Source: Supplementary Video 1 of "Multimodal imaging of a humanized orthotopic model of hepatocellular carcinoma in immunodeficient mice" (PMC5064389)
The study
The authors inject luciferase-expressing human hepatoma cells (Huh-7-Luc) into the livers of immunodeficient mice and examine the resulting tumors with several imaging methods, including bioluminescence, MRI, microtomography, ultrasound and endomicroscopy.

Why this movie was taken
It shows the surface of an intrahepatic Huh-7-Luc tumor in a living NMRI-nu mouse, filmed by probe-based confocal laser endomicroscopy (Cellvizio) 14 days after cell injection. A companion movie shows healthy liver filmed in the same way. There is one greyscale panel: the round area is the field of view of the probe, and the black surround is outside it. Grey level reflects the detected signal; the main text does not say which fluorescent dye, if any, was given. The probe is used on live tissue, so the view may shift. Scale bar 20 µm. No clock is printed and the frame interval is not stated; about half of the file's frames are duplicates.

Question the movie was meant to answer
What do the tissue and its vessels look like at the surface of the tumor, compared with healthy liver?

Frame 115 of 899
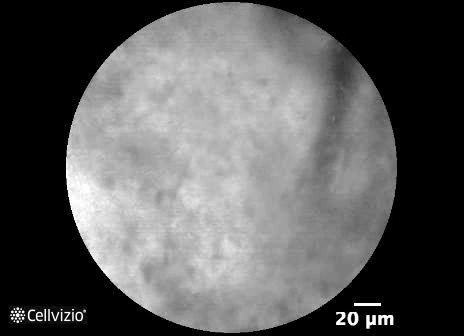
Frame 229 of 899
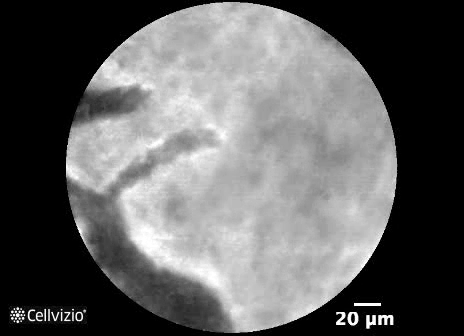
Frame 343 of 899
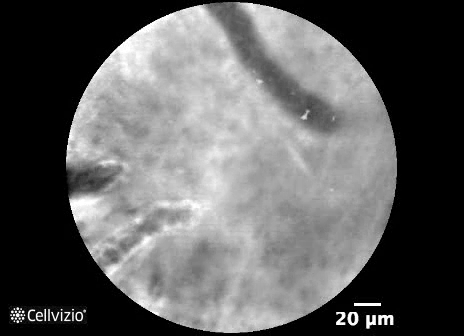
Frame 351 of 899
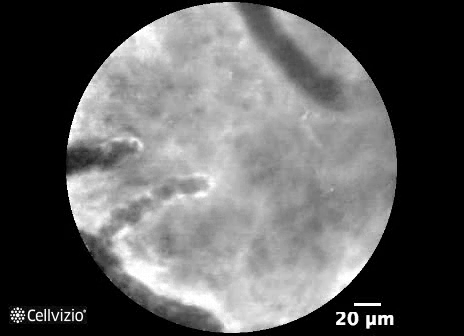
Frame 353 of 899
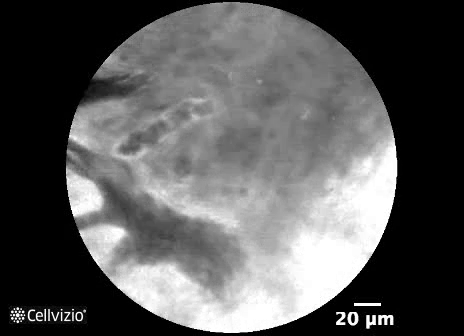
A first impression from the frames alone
Candidate blind-ended branch: a bright rim closes around its tip while dark contents shuffle inside. Seen: through about 150 frames, the far end of the branch stays at the same place in the tissue and keeps a rounded shape. In frames 308 and 334 the bright rim wraps round the tip like a cap. The contents change from beads (206) to a near-solid column (257) to grains or clumps (283-351), but the visible dark column does not extend past the cap in the sampled frames. The neighbouring stub also ends bluntly with a bright tip. Established: new vessel sprouts can be blind-ended and can hold red cells before they connect. Inference: red cells may slosh in and out of a dead-end sprout opening into the trunk, so the contents would change without through-flow. The notes treated these changes mainly as passing flow, pressure or focus and did not use the closed cap. The main alternative is a vessel turning steeply downward, which could look capped in a single optical plane.

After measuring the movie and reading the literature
Tumour vessel with a capped, churning end
One small vessel on a mouse liver tumour looks as if it ends in a closed, bright-rimmed tip, but its dark contents change from image to image right up to that tip, so it more likely turns out of the imaged layer than ends blind.

The question is whether a small side branch on a liver tumour is a dead-end sprout with red cells sloshing in it. The tests that would decide it, a depth stack and tracking of single red cells, cannot be run: the movie has one depth setting, and the cells move too far between images.

The picture is as the first reader described. Intravenous fluorescein was used, so dark grains are probably red cells and plasma should be bright (inference). After removing probe motion, the end of this one branch stayed in place from frame 207 to 351 (about 6 s) with a scatter of about 2.4 µm, and the rim at its tip was brighter than tissue beyond in 73 of 73 frames. The neighbouring stub is also blunt and bright-tipped, but the field edge cuts it.

The contents weigh against a blind end. Next to the tip they changed more than tissue at the side, and more than tissue beyond the tip, in 72 of 72 frame pairs. The change did not fall from base to tip: it was larger at the tip than mid-branch in 41 of 72 pairs. Tissue in the same frames serves as the control for drift and focus. In a stiff closed tube about 11 µm wide and roughly 80 µm long, exchange should die away with depth (inference). The simplest reading is that blood passes through and the vessel turns out of the focal plane, with plasma at the bend looking like a cap (inference). Several other vessels here stop bluntly or fade, and the rim lines side walls too.

Some results go the other way. One kymograph measure found more persistence near the tip (0.26 against 0.03-0.11). The end is crisper than a clearly fading vessel, and no continuation is seen. Direction is unsettled: a weak tipward bias at one frame (0.076, CI 0.021 to 0.132) vanished at two, and synthetic fast or alternating streams escaped the test. I found no usable vessel with known flow or known stasis for comparison. A compliant or leaky blind sprout therefore stays possible, at about 0.15.

The paper reports only dense, disorganized vessels; Figs 3 and 4 and Supplementary Figs 9 and 10 do not show this. The healthy movie shows no such branch in 32 frames, but is blurred. Back-and-forth blood movement in tumour vessels by the same method is published (PMC5575283), as are perfused extending sprouts in cornea (PMC6045577). The observation is real; the dead-end interpretation is not supported and the likely explanation is ordinary.

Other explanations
1. Blind-ended sprout with sloshing red cells, about 0.15. For: fixed rounded tip, closed rim, opens into the trunk; extra persistence at the tip in one measure. Against: churn does not fall towards the tip (tip greater than mid in 41 of 72 pairs). It would need a compliant or leaky end or strong probe pumping. Reversals were not detected, but the test also misses a synthetic alternating stream, so that is not evidence against.

2. Hairpin or overlapping limbs with two-way flow in one outline, about 0.06. For: one apparent away-from-tip streak in the lower lane at about 296-320, opposite-signed lanes at 323-351. Against: streak read by eye; the lower lane has no away-from-tip bias over 295-323; rim lanes are sensitive to registration.

3. Static contents with focus, pressure or registration changes, about 0.04. Against: tissue in the same frames changes less in 72 of 72 pairs. Pressure or depth may explain the slow changes (thin beads at 193-207, dark column at 249-255); untested.

4. A constriction or plug at the tip that stops red cells but passes plasma, about 0.05. Untested.

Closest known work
PMC5575283 (opened, passages), the nearest: same method (fluorescein endomicroscopy, 12 frames/s) in human gastric and rectal tumours; describes discontinuous, defective and "back and forth flow of blood cells". Same: moving blood cells in tumour vessels by endomicroscopy. Differs: human gut, no blind-tip claim in the passages read. Left as new: only the candidate capped tip in an orthotopic liver tumour, which is not established here.

PMC6045577 (opened, passages): intravital mouse cornea; sprouts are blind-ended and, while extending, "frequently lumenized and perfused" by dextran. Differs: tracer, cornea, no red-cell sloshing in the passages read.

PMC2963609 (not opened, abstract opening): VEGF-driven vessels with blind ends.

PMC6584847 (not opened, abstract opening): endomicroscopy of gastric cancer; flow defects very rare.

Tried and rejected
First tip tracking slipped at frames 269-271 on a large probe shift; redone. First lag correlations suggested tipward flow of 2-4 px/frame in every segment, but the peak did not scale with longer lags and the bias shrank with no two-frame effect after tissue correction, so one-way flow is not claimed. A patch-correlation control was dominated by vessel edges and showed no lumen-tissue difference; discarded as insensitive. No good positive control for known through-flow or negative control for stagnant blood was obtained: in a check the upper vessel is too uniform, its signal mostly fixed probe specks, and the trunk run was dominated by edges. No continuation beyond the tip was seen before 205 or after 351, but the tip nears or leaves the field.

